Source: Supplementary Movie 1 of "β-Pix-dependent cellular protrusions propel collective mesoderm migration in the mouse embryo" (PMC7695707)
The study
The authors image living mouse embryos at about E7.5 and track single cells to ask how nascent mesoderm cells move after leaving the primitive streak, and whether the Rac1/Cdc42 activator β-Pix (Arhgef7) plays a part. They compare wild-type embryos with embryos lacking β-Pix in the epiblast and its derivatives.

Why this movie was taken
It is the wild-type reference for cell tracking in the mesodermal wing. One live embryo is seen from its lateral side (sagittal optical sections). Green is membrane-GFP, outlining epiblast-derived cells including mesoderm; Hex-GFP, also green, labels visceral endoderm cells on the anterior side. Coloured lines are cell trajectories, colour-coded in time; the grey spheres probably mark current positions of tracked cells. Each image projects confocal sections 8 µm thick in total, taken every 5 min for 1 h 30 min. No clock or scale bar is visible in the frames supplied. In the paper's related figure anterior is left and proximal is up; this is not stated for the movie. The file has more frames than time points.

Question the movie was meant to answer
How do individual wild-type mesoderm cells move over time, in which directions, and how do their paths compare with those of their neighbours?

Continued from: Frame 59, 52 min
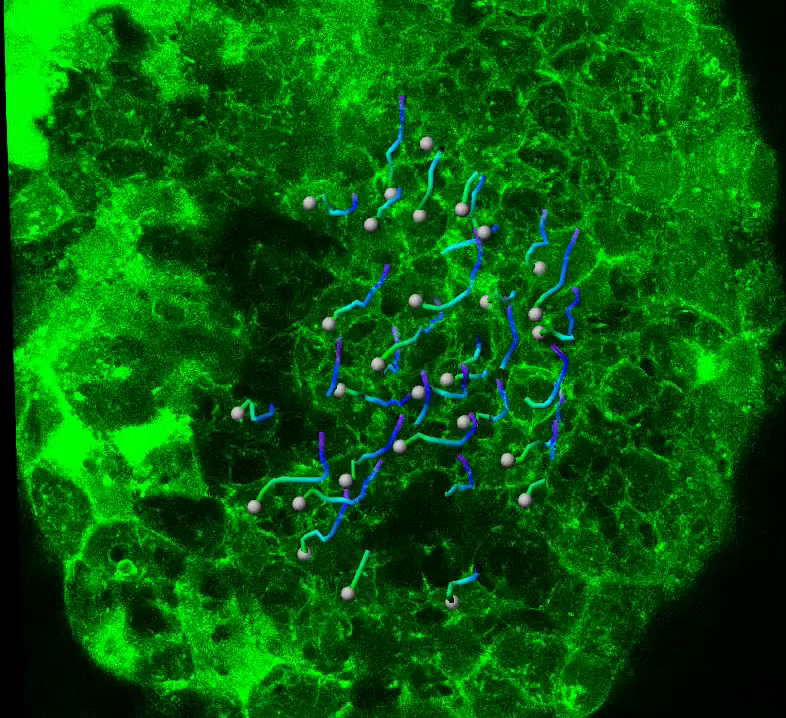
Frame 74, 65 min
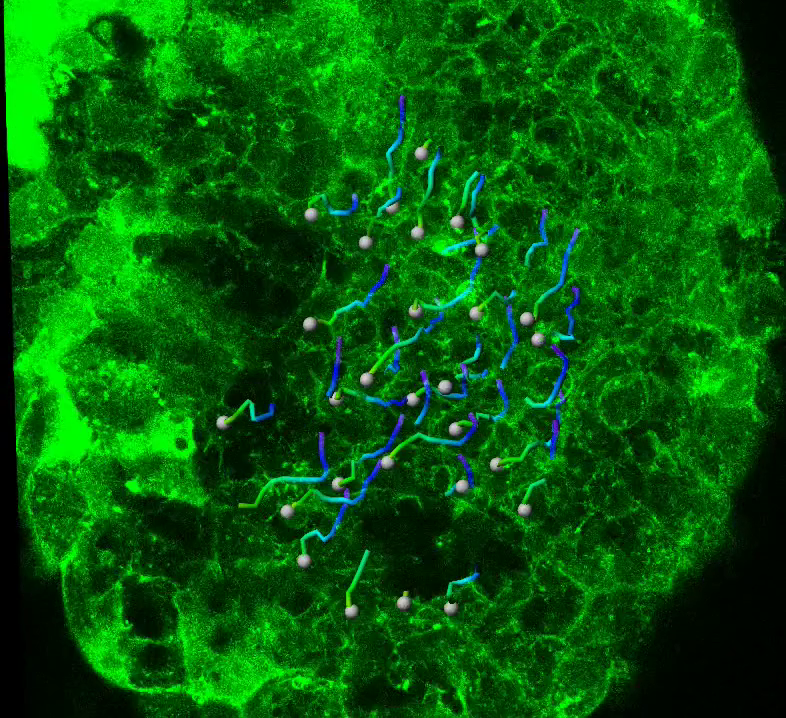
The mesoderm cells resume migrating over two sampled steps, with headings that depend on where they sit in the wing. Most proximal cells move distally; since the anterior Hex-GFP domain also shifts slightly distally, tissue motion probably supplies part of that. Several mid-wing and distal cells still combine distal and anterior travel. Three leading cells advance clearly anteriorly while the Hex-GFP border makes little anterior movement, which favours active crawling, though changed depth makes that reference imperfect. Posterior neighbours mostly take shorter steps.

The two most anterior tracked cells, previously matched, now part: the proximal one goes distally and the other anterior-distally. Uniform tissue motion therefore cannot explain both; regional deformation or individual steering must contribute.

In the anterior surface cell, the ring-like vesicle gives way to a large dark, angular profile, and a vacuole appears within Hex-GFP. Vesicle fusion is possible, but membrane patterns change across the embryo, so a depth shift is likelier. It may also explain why a distal-front leader drops out after its anterior run.

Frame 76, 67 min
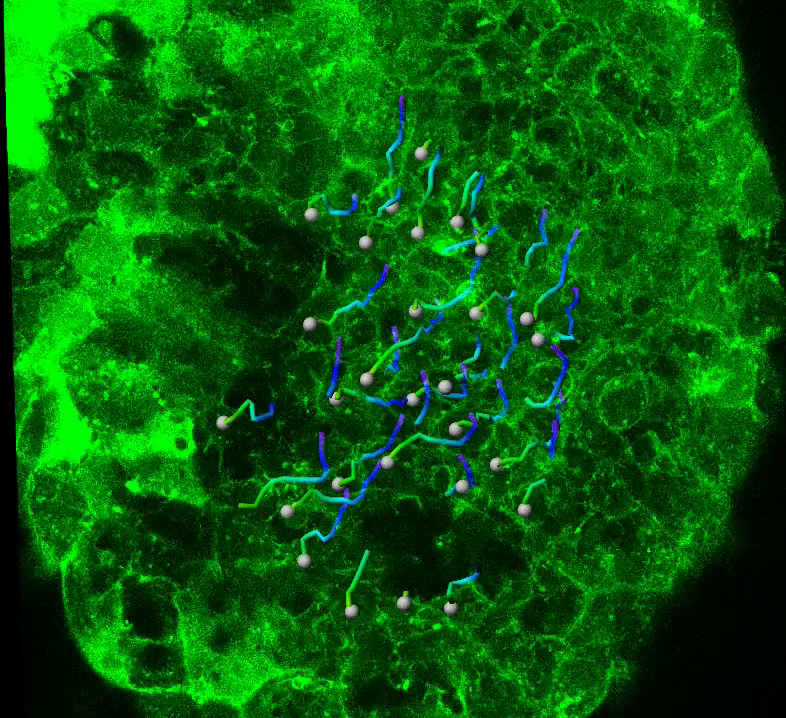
The embryo shows no new behaviour: every tracked mesoderm cell, the wing's membrane-GFP outlines, the dark angular profile in the anterior surface cell and the Hex-GFP border match 65 min. This is almost certainly one time point held again, so the leading cells' anterior advance and the split between the two most anterior tracked cells are neither strengthened nor weakened.

The accumulated paths show wing cells overlapping each other's tracks, but drift decides how much that means. In the mid-wing, the cell that ran almost entirely anteriorly now sits near where another cell's distal path ended. Tissue has shifted only slightly since that path stopped, so the two places are still within a cell's width, and the cells may really have changed neighbours, as expected of a loose mesenchyme. A second cell lies on the spot where the anterior runner began, but the embryo has since shifted distally by most of a cell's width, so it probably does not occupy the same piece of tissue. The projection cannot show whether any of these cells shared a depth; they may have passed above or below each other.

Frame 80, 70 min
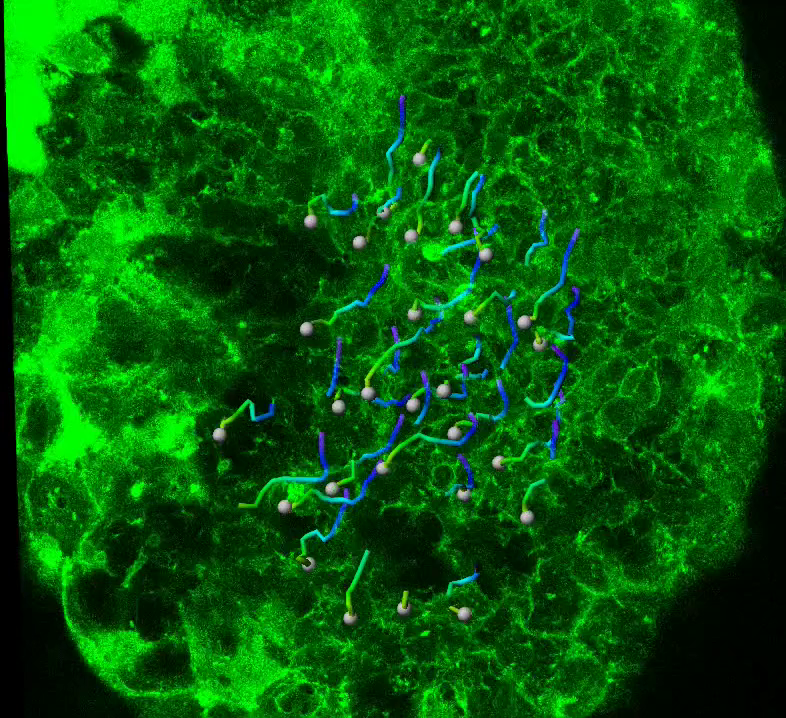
The mesoderm cells resume moving: most shift a short, similar distance distally, while only some proximal and mid-wing cells keep a modest anterior tilt. The weaker tilt does not mean that anterior crawling has slackened. In this step the outer layer moves slightly posteriorly, and relative to it the cells advance anteriorly at about their recent pace. Individual crawling is clearest in cells that depart from the rest. One mid-wing cell moves distally two to three times as far as most, one near the distal tip swings posteriorly, and a front cell edges back proximally. Another front cell's path goes anteriorly and then doubles back, so even leaders reorient within a few minutes, perhaps as one protrusion loses out to another. Straighter runs alternating with tumbling have been described for mouse mesoderm before (PMC6450669).

The two most anterior tracked cells both head distally, so their split at 65 min was brief.

The dark angular profile in the anterior surface cell loses its proximal border, and a membrane-GFP strand appears there. With the Hex-GFP vacuole gone too, this further weakens vesicle fusion and favours changed depth. The radiating membrane focus on the posterior side has the same ambiguity.

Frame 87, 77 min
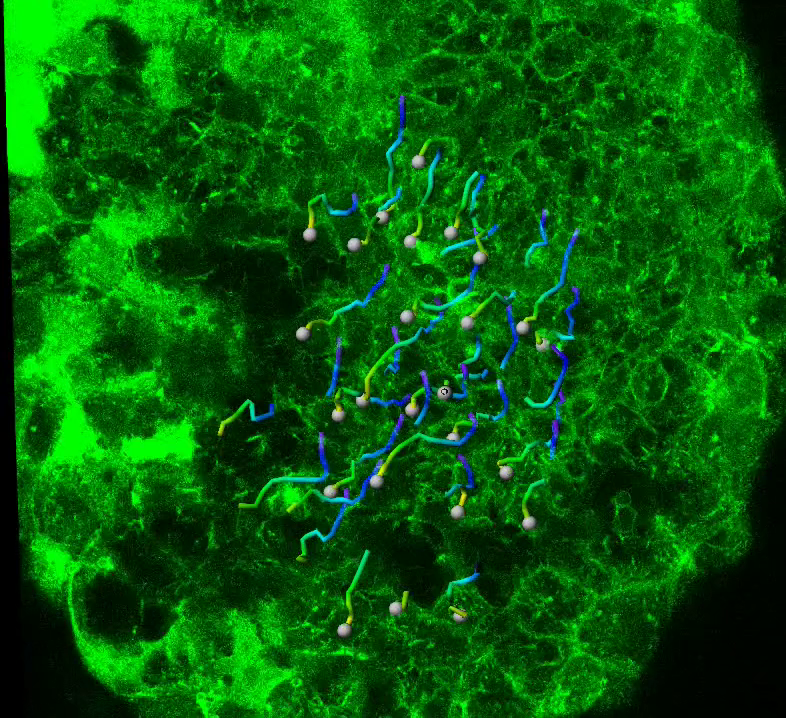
The mesoderm cells take one more sampled step, then the same time point is held. Most tracked cells move only a short way, distally with a slight anterior tilt, a shared component that may include tissue motion. Active crawling is better supported in those that depart from it: one near the distal part of the wing moves distally several times farther than most, while a close posterior neighbour heads posterior-distally. Nearby wild-type cells can therefore still choose different speeds and headings.

Three cells at the anterior-distal front lose their markers together, including one of the two most anterior tracked cells. Meanwhile a Hex-GFP domain becomes a sharp-edged block, a large dark rounded profile appears at the anterior-distal margin, and the radiating membrane focus on the posterior side disappears. Such widespread change in one step favours a shift in depth over new expression or cell remodelling. The front is therefore now undersampled, and its lost leaders cannot be taken to have stopped.

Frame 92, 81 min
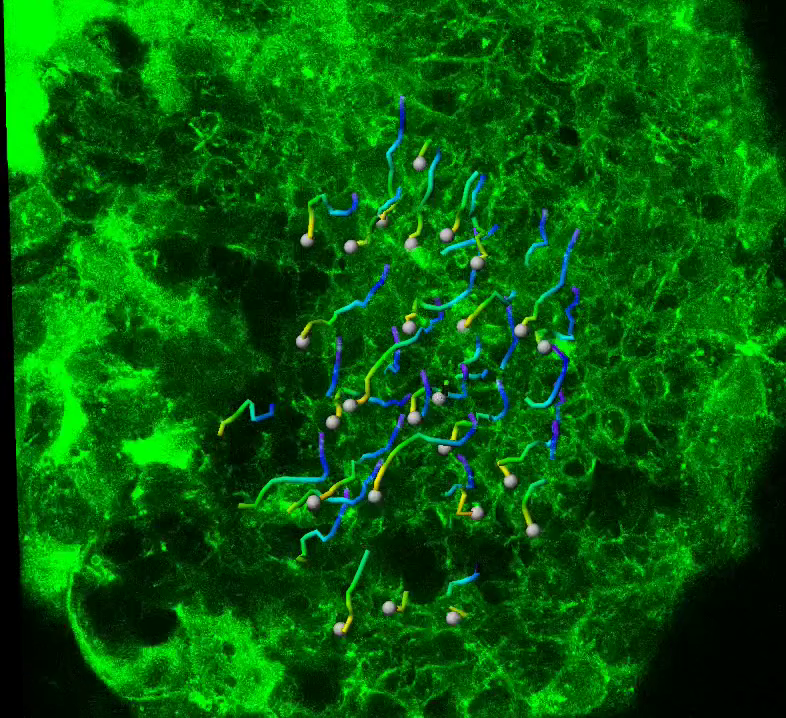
The mesoderm cells migrate again, and the distal half of the wing now fans out while the proximal cells barely advance. Toward the anterior side, one distal cell takes a long anterior-distal step onto the path of a leader whose marker was lost earlier, and a mid-wing cell also veers anteriorly. A distal neighbour of these instead turns sharply from distal to posterior and moves about as far, while two other posterior-distal cells tilt the same way. Whole-embryo drift cannot send neighbours in opposite directions, and the large dark profile at the anterior-distal margin stays nearly still, so individual protrusive steering probably dominates here, though regional spreading of tissue could contribute. Wild-type guidance therefore looks like a bias that cells can override, even late in the movie.

The shared distal component remains ambiguous because the Hex-GFP block also shifts distally while changing shape. The radiating membrane focus on the posterior side reappears and another appears proximal-anteriorly; both could be vertices of surface cells entering focus.

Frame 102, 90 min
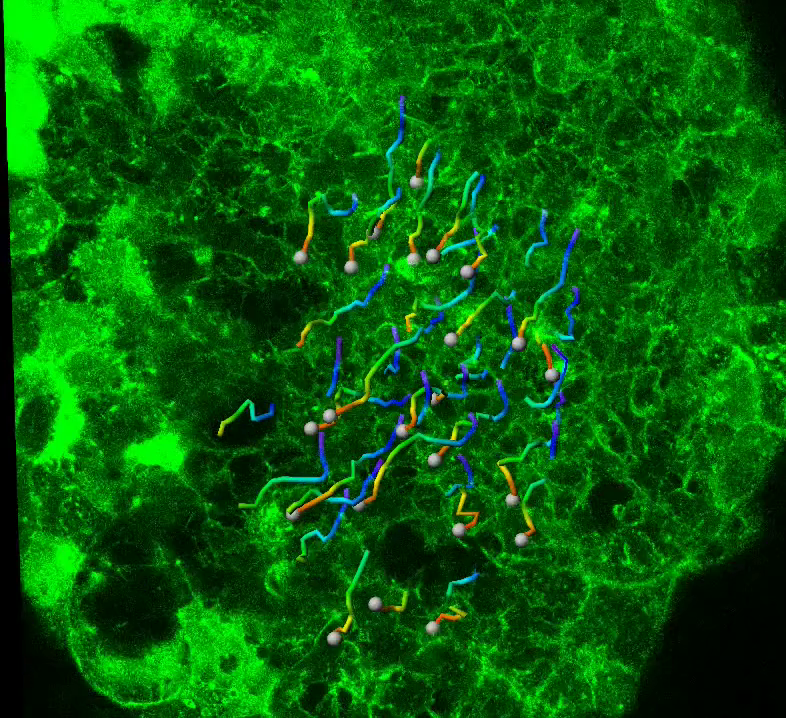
The mesoderm cells regain a largely shared anterior-distal heading over two sampled steps. Mid-wing and distal cells step most clearly toward the Hex-GFP flank while the Hex-GFP block stays nearly still, which favours crawling. Most proximal cells run mainly distally. One posterior cell goes posterior-distally, mostly in the second step.

The distal cell that had swung posteriorly doubles back anterior-distally in both steps, so the fanning at 81 min was partly a brief detour: steering seems to fluctuate around a persistent bias, perhaps as protrusions compete.

Strands and rounded outlines appear ahead of the wing, but dark profiles and a long membrane arc appear elsewhere too, so changed depth is likelier than invasion. Two more markers drop out.

Across the movie, these wild-type cells travel diagonally with variable speeds and bends, sharing a heading without moving as a sheet. The outer layer shifts distally by more than half of what the longest-followed cells cover in that direction, so the raw paths overstate distal crawling. It shifts anteriorly by at most about a third of theirs, so the anterior advance is mostly their own. β-Pix's role needs the mutant comparison.

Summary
Epiblast-derived cells leave the primitive streak, become mesenchymal and, as other work shows, crawl between epiblast and visceral endoderm along meandering paths that depend on Rac1 and RhoA (PMC6450669). This wild-type wing is already populated at 0 min, its membrane-GFP outlines ragged and loosely packed. Through 20 min nearly all tracked cells advance distally, but the outer layer shifts the same way by most of that distance. At 22 min cells and tissue tilt anteriorly together. By 32–37 min the embryo's distal shift has stopped, cells step anteriorly, and many paths hook toward the Hex-GFP flank. From then on the typical cell gains anteriorly on the outer layer at nearly every sampled step, even at 70 min, when the raw paths look less anterior. Individuals depart from this: headings diverge at 43 min, distal neighbours fan apart at 81 min, and most are anterior-distal again by 90 min. Steering therefore probably fluctuates around a persistent bias. Changing depth ends some tracks and alters the visible tissue. Near the distal tip, a surface-layer cell divides between 0 and 3 min, and its daughters become angular by 12 min.

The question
Partly answered. Wild-type mesoderm cells move anteriorly and distally along bent paths of unequal length; several reverse or detour. Neighbours usually share a heading but do not keep pace or formation. More than half of the distal displacement of the longest-followed cells is matched by outer-layer tissue, whereas at most about a third of their anterior displacement is, so anterior migration is the better-supported crawling. The 37 min frame shows the hooked paths, 67 min the differing path lengths, and 81 and 90 min a detour and return. True speed, depth movement and contact are not resolved, because the view is a projection without a scale, the displayed paths include whole-embryo motion, and some leaders drop out. One wild-type embryo cannot show what β-Pix does.

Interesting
Paths bend from the proximal wing to the distal front at nearly the same time (32–37 min). The bend coincides with the end of the embryo's distal shift, and posterior and distal surface tissue moves anteriorly too. A wing-wide cue may still act, but rotation or drift could make much of the corner. I am confident of the bend, not its cause. Subtracting the motion of endoderm and epiblast nuclei in 3D would separate these.

Mesoderm cells come near or cross other cells' earlier paths (32, 67 and 81 min). They may exchange neighbours, follow shared matrix or fill vacated space. Some overlaps survive allowance for tissue drift and one at 67 min probably does not; contact is uncertain. Other work describes mouse mesoderm cells as migrating individually, without coordination (PMC3704669), so how far these neighbours interact is a real question. Sparse membrane labelling with fast 3D imaging, plus a fibronectin reporter, would test this.

The dividing surface-layer cell's neighbours stay joined around its daughters, which become angular within a few sampled steps. The layer may preserve its barrier by keeping junctions through division. Division is very likely; the cell's definitive endoderm identity and junction maintenance are guesses. Sox17 and E-cadherin reporters with a histone marker could test them.

